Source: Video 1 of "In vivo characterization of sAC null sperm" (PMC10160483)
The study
The authors compare sperm from wild-type (WT) mice and mice lacking soluble adenylyl cyclase (sAC-/-), a bicarbonate-stimulated enzyme that makes cAMP. They study sperm taken from the epididymis, sperm recovered from the female tract after mating, and sperm in the female tract.

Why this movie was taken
It documents motility of sperm surgically taken from the cauda epididymis, never ejaculated. Six panels: left WT, right sAC-/-; top, no addition (-); middle, 20 mM bicarbonate plus 5 mg/ml BSA (+HCO3-/BSA, capacitating medium); bottom, cell-permeable 8Br-cAMP plus IBMX (+cAMP). Incubation was 20 min; slides were kept at 37°C. Sperm appear pale on black. Coloured tracks are drawn by computer-assisted sperm analysis (CASA) software: green motile, turquoise progressive, pink hyperactivated, red static, yellow not counted. Some blue marks are not explained. CASA acquired 45 frames at 60 Hz; how this maps to the file's 151 frames is not stated. No clock or scale bar.

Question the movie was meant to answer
How do epididymal sperm of each genotype move in each medium, and does movement differ between genotypes or treatments?

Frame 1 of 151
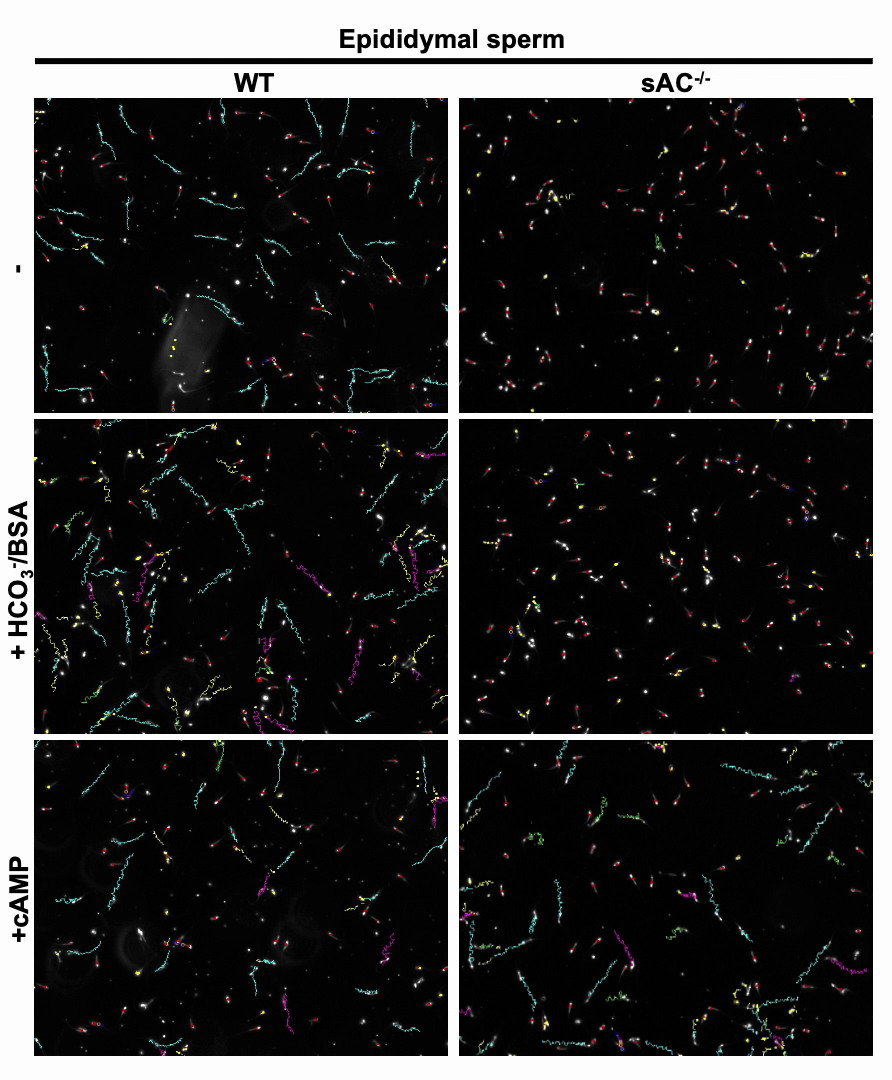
Each cell here is a mouse sperm from the cauda epididymis, with a head that carries the DNA and a flagellum whose dynein motors slide microtubules to make it bend. In the epididymis, sperm are held largely quiescent in low bicarbonate. Known from other work, bicarbonate stimulates sAC, and the resulting cAMP activates PKA, which speeds the beat. During capacitation, albumin also removes membrane cholesterol, and calcium entry through CatSper drives the deep, asymmetric bends of hyperactivation. The experiment asks which steps fail without sAC, and whether 8Br-cAMP, with IBMX blocking its breakdown, can bypass the enzyme.

The CASA tracks are already drawn, so this frame summarises movement rather than showing it begin. Without additions, many WT sperm swim progressively along smooth paths, though others are static. In bicarbonate/BSA, WT paths zigzag as the heads swing widely, and several cells are scored hyperactivated, consistent with capacitation under way. Nearly all sAC-/- sperm are static in both of these media, so bicarbonate does not rescue them. With cAMP, many sAC-/- sperm make long progressive tracks and a few are hyperactivated, so their flagella can still propel them and probably lack mainly the signal. WT sperm in cAMP are mixed: progressive, static and a few hyperactivated.

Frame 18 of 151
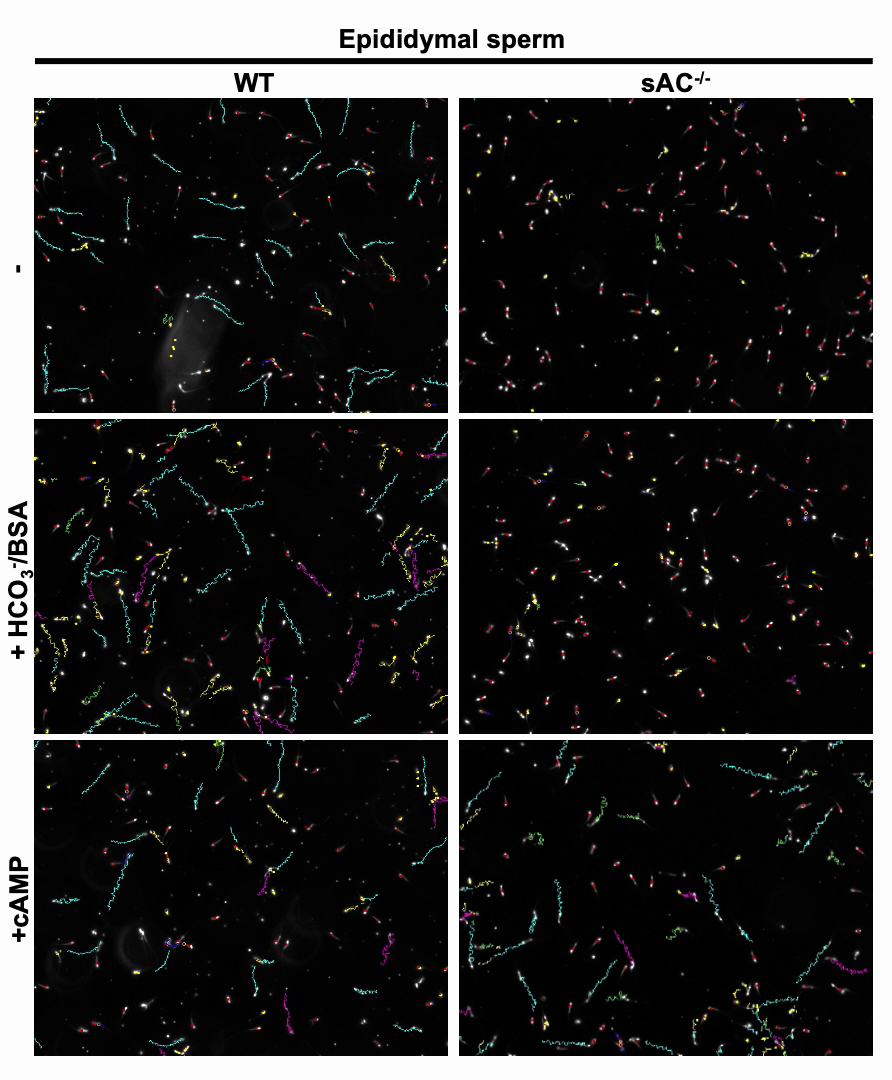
Motile WT sperm are swimming. In all three media, heads that lay near one end of their drawn paths at frame 1 have advanced step by step to near the other end, driven by flagellar beating, while static neighbours stay put. No population switches mode, as expected after a 20 min incubation that had already set each cell's motility.

In bicarbonate/BSA, nearly all sAC-/- heads keep their positions over the same interval, which supports a real lack of propulsion and argues against bicarbonate rescue. They are not all motionless: a few heads swing or pivot, including the cell with a small path scored hyperactivated, which turns through a large angle but barely travels. Its flagellum therefore probably still bends, without useful thrust. Small vibratory movements are known in sAC-null sperm (PMC9929232).

The sAC-/- clips without additions and with cAMP are still images here, so their cells' fixed positions say nothing about beating. Only the drawn tracks speak for them: long paths with cAMP, almost none without additions. That contrast fits cAMP acting downstream of the missing enzyme.

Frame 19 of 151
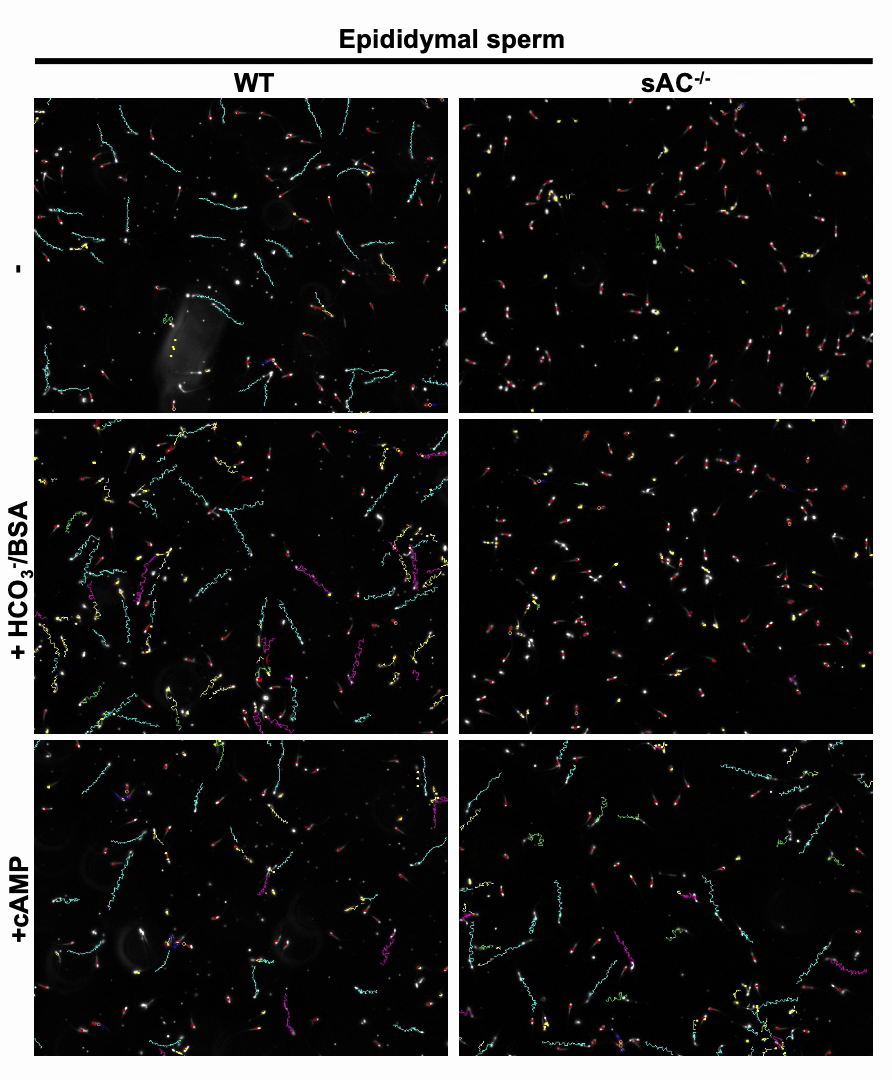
No sperm population changes its swimming mode over this single frame step. That is expected, because cAMP signalling and capacitation alter the flagellar beat over seconds to minutes, and these cells had already been incubated for 20 min. WT swimmers make one more small advance and now sit at the ends of their drawn paths. The unexplained blue marks shift among the WT sperm in cAMP, but no matching long displacement of a cell is evident, so I would not read them as a burst of swimming.

The sAC-/- sperm in bicarbonate/BSA again stay in place. The sAC-/- clip without additions is still a frozen image and the one with cAMP still shows its opening positions, so neither adds evidence about beating yet.

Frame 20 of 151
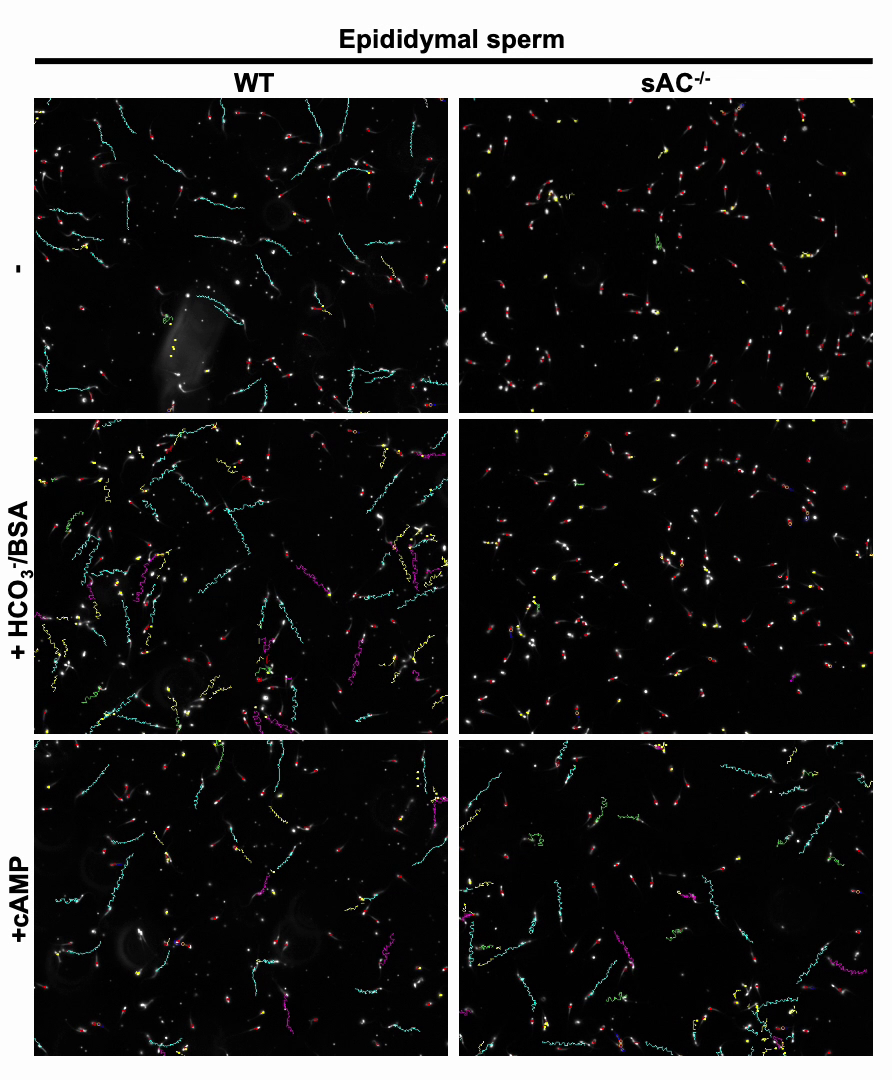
Many WT sperm in bicarbonate/BSA now appear at the opposite ends of their drawn paths, but this is not a sudden burst of swimming. A flagellum cannot carry a cell along its whole recorded path in one frame step, so the CASA clip has restarted in this panel. Several heads now sit at one end with the flagellum trailing outward, as expected before they swim along the track. Many WT sperm in the other two media shift similarly.

The restart is still informative. It supports the drawn paths as records of real, sustained propulsion by the flagella. Neighbouring static sperm stay in place, which argues against the whole field sliding.

The sAC-/- clip in bicarbonate/BSA restarts at the same moment, yet nearly all its heads stay where they were; only the few that twitch or pivot change posture. Start and end of the recording nearly coincide for these cells, which means almost no net travel and fits flagella lacking the cAMP drive. With cAMP, the sAC-/- clip has begun to play and cells with long tracks take their first small steps. The clip without additions is still a frozen image, so it cannot be compared.

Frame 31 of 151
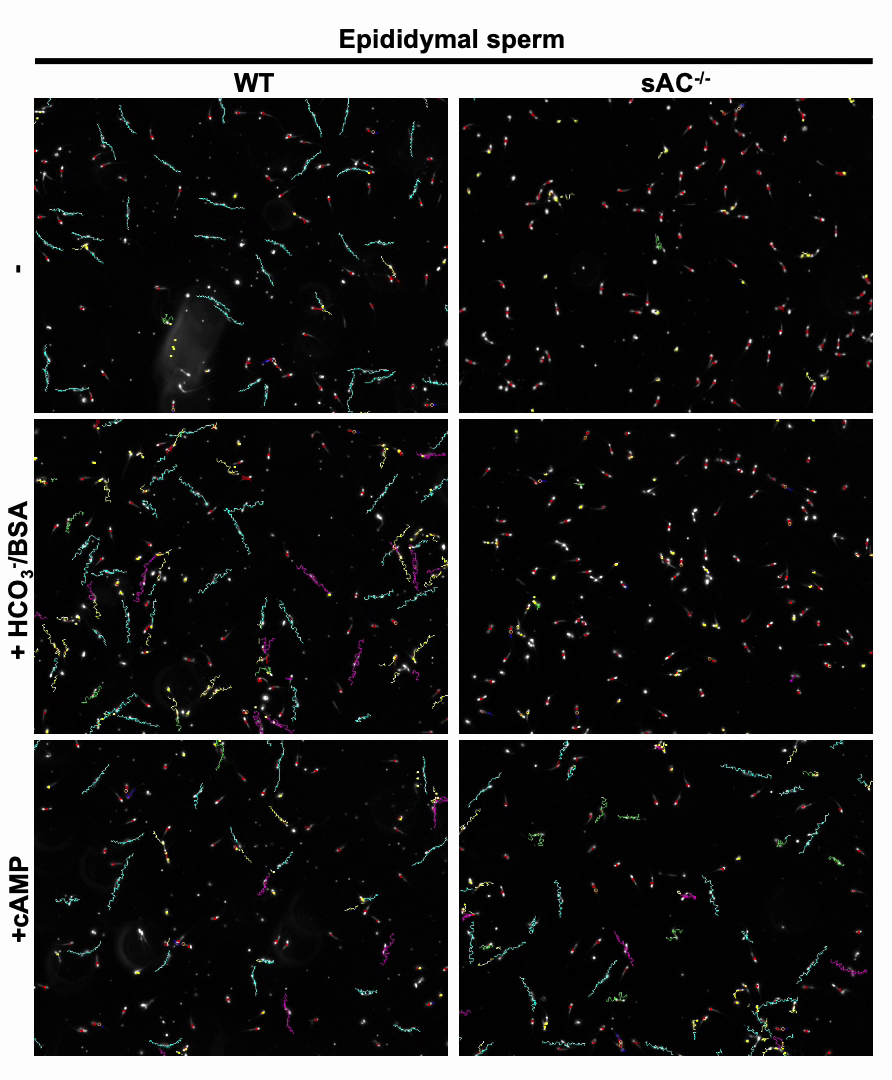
WT sperm are now being carried along their paths by the beating flagella. Without additions and in bicarbonate/BSA, many heads that sat at one end of a track now lie partway along it. This gradual advance, unlike the earlier jump, is real swimming and strengthens the restart reading. Neighbours travel in different directions while static cells stay put, so flow is not carrying them. In bicarbonate/BSA, the heads follow widely zigzagging paths, probably because stronger flagellar bends swing the head sideways as the cell advances.

With cAMP, sAC-/- sperm progress along several long tracks. This is the first time their swimming itself can be watched, and it shows that the direct signal supports sustained propulsion even though the enzyme is missing.

In bicarbonate/BSA, nearly all sAC-/- heads keep their positions over the same interval, apart from a few that swing or pivot on the spot. This is stronger evidence than the single-frame steps that these cells lack effective thrust. The sAC-/- clip without additions is still frozen, so its fixed cells are not yet evidence of immobility.

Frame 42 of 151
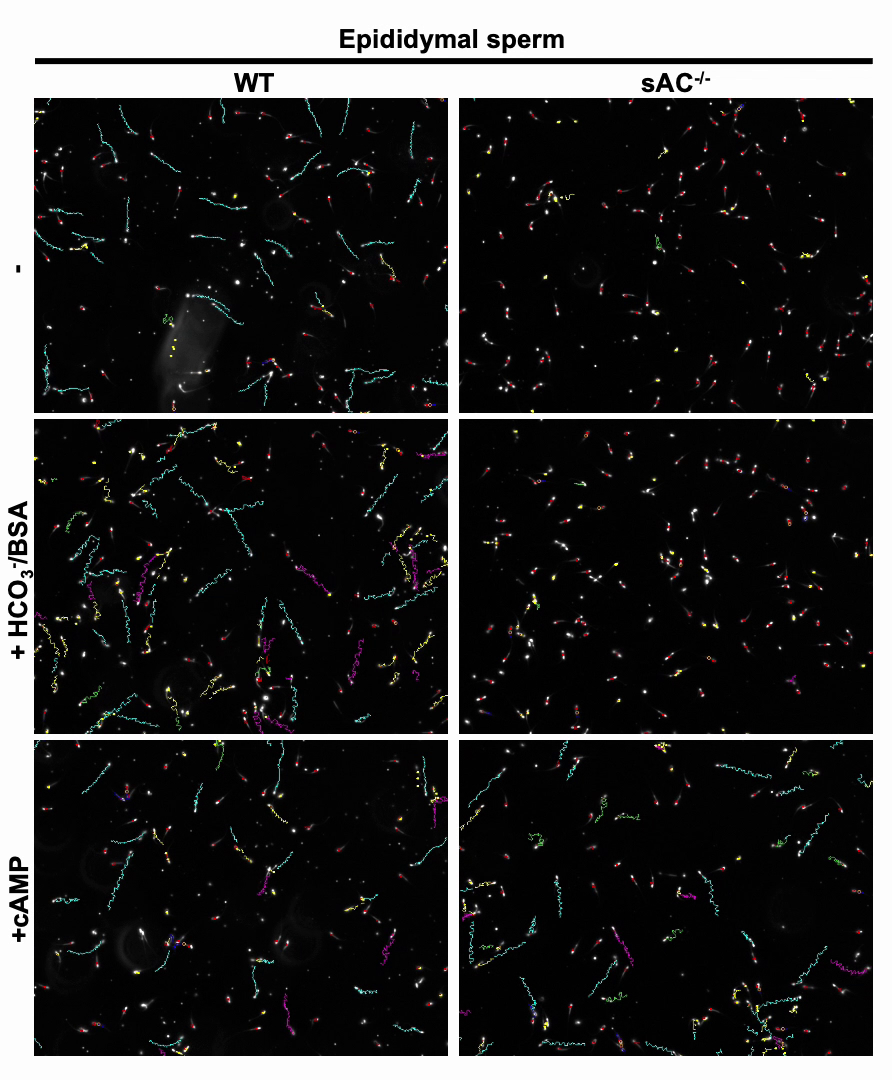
The flagella of motile WT sperm keep delivering thrust. Between frames 31 and 42, many heads without additions and in bicarbonate/BSA moved from partway along their tracks to near one end. The advance looks gradual, with no jump like the one at frame 20, so this continues the same swimming bout and is not a new response.

Rescued sAC-/- sperm in cAMP also keep moving, but unevenly. Some follow long progressive tracks, while others, scored only as motile, have short, tangled paths and gain little distance. Many neighbours stay static. Adding cAMP therefore restores beating without making every cell swim efficiently. The non-responders may be dead, damaged or stuck, or may have received too little signal; the movie cannot separate these.

In bicarbonate/BSA, nearly all sAC-/- heads still hold their positions while WT sperm travel, again pointing to a lack of effective thrust when the enzyme is missing. Without additions, the sAC-/- clip has been frozen up to this point, so the comparison in that medium has yet to be made.

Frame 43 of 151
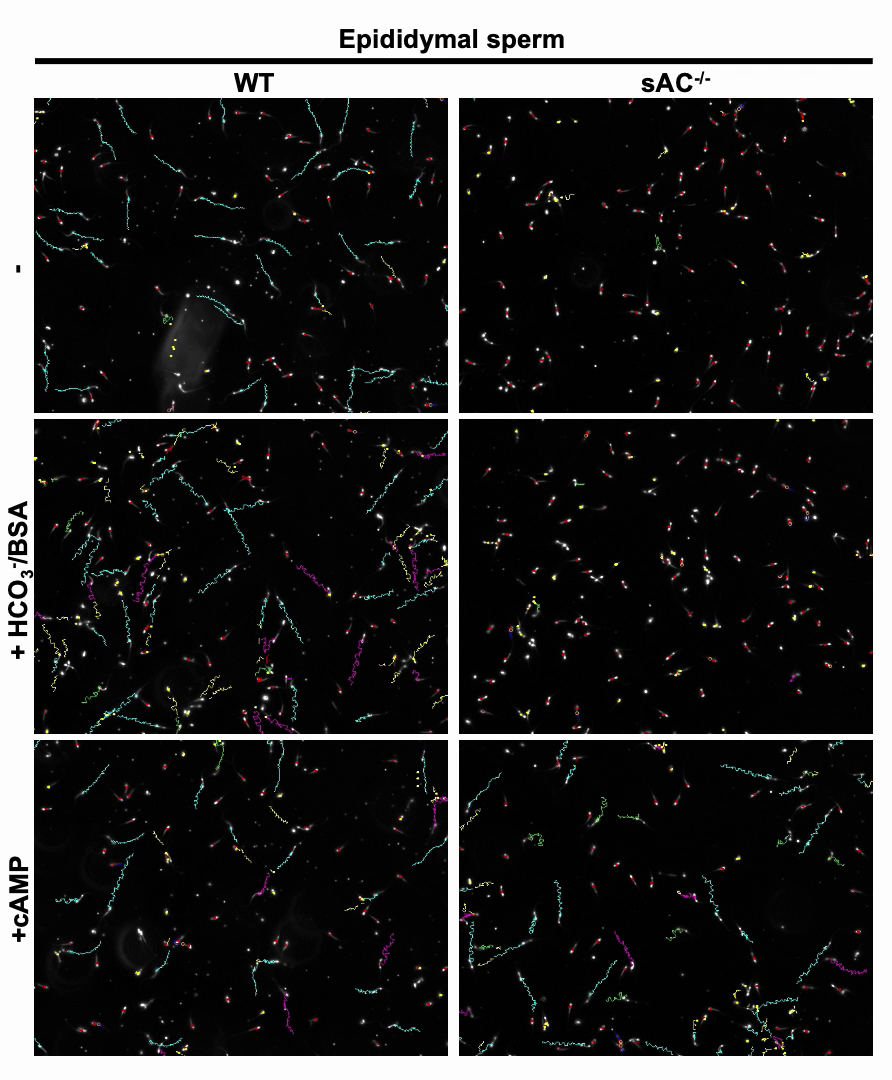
The sperm are not starting a new response here. The same short swimming bout is replaying. In one step many WT sperm in bicarbonate/BSA return from the far end of their tracks to the start, with the flagellum trailing off the path behind the head, including a cell scored hyperactivated. No flagellum could do that, and the same reset was seen at frame 20. Many WT sperm without additions and many rescued sAC-/- sperm in cAMP reset too, while static neighbours stay put.

The 23-frame gap between resets suggests that each pass shows the 45-frame CASA recording, about 0.75 s, with frames skipped; that is my inference. If so, each zigzag path was produced by only a few flagellar beats, far too brief for capacitation to progress.

The sAC-/- clip in bicarbonate/BSA also loops, but nearly all its heads show no comparable return, so these cells gained almost no ground across a full recording. That fits a beat lacking effective cAMP drive, with a minority twitching in place. The sAC-/- clip without additions is only now starting to play.

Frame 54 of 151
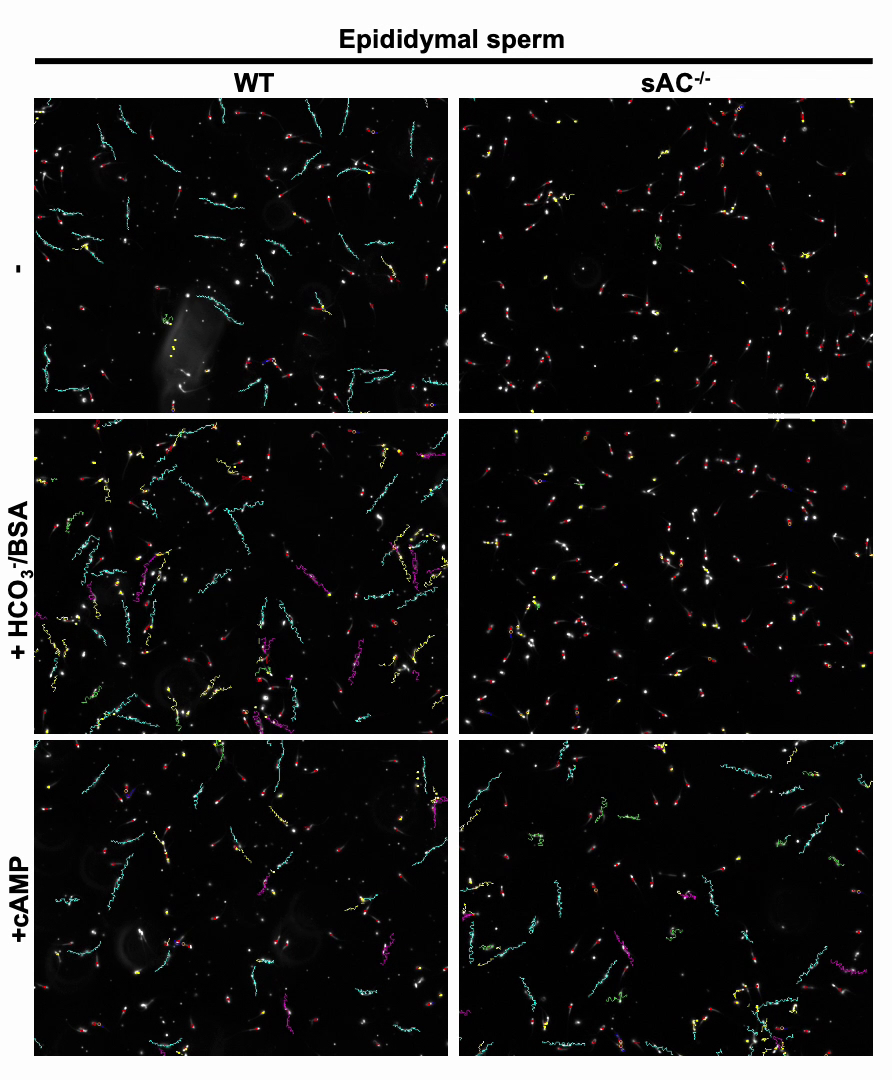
Motile WT sperm are swimming forward again, driven by continuous flagellar beating. Without additions and in bicarbonate/BSA, many heads that were at the start of their tracks now lie partway along, and the flagella that trailed off the path now lie over the stretch just swum. The advance is gradual. At this scale viscosity overwhelms inertia, so a sperm cannot coast, and steady progress means its dynein motors are working throughout.

Several rescued sAC-/- sperm in cAMP likewise move inward along their long tracks. Those with short, tangled paths gain little ground, probably because their beat is poorly directed or they are partly stuck.

The sAC-/- clip without additions is now playing, and it gives the first live view of these cells. Most hold their positions, so they do lack effective thrust, but a minority swing the head or pivot in place, and one scored motile zigzags slowly along a short path. The flagella of these few can evidently still bend. The bicarbonate/BSA field looks much the same.

For the other panels this pass replays the same cells, so it adds no independent sample.

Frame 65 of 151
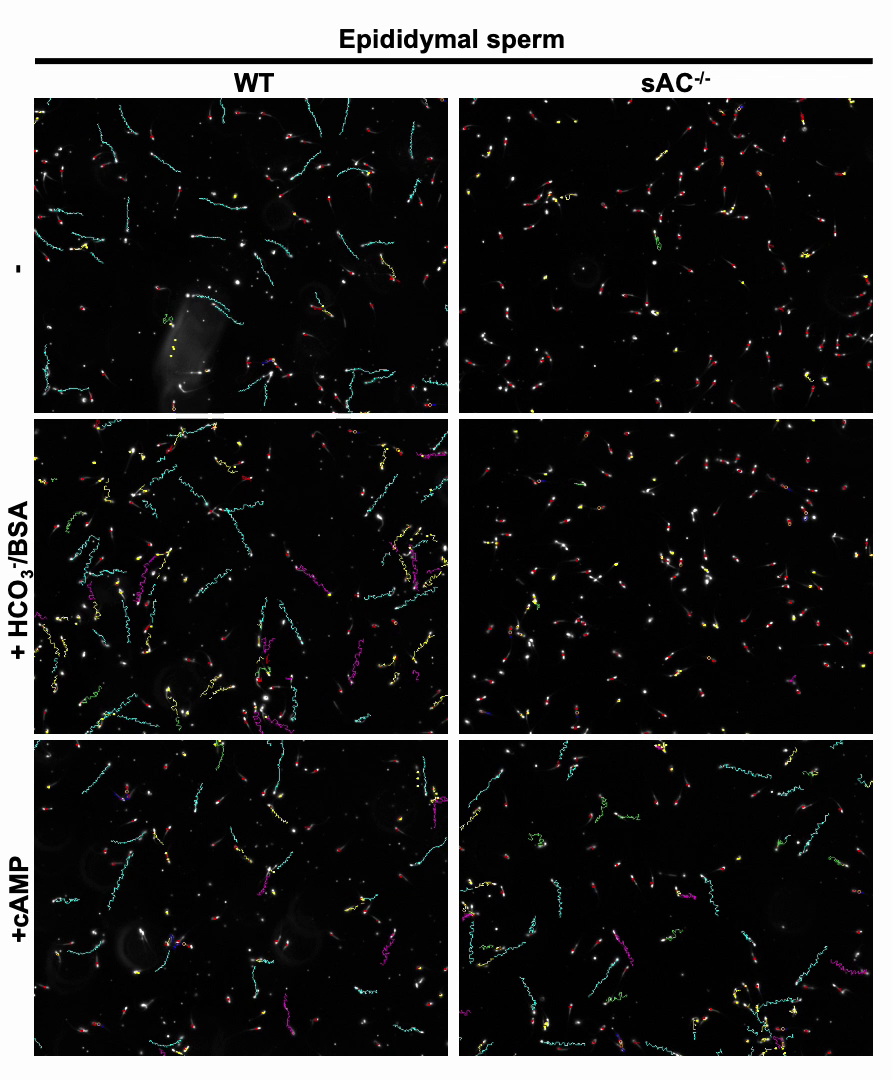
Motile WT sperm keep swimming to near the ends of their paths. Without additions and in bicarbonate/BSA, many heads that were partway along at frame 54 are now close to one end, with no jump in between. This repeats the second half of the earlier pass, so it adds no new cells or responses.

The sAC-/- sperm without additions have now been seen through one whole recording. Nearly all stay in place, some twitching, and the one clear traveller covers only about half the distance of a typical WT swimmer. WT sperm swim in the same medium, so they probably have enough basal sAC activity to power forward swimming, perhaps using bicarbonate formed from CO2 by carbonic anhydrase (PMC2991337). Added bicarbonate/BSA then changes the style of swimming, giving wider zigzags and more hyperactivated cells.

With cAMP, several sAC-/- sperm again advance on long tracks, some also with zigzags. A structurally defective flagellum could not be rescued this way, so the responding cells lacked mainly cAMP; the cells that stay static with cAMP could still be damaged.

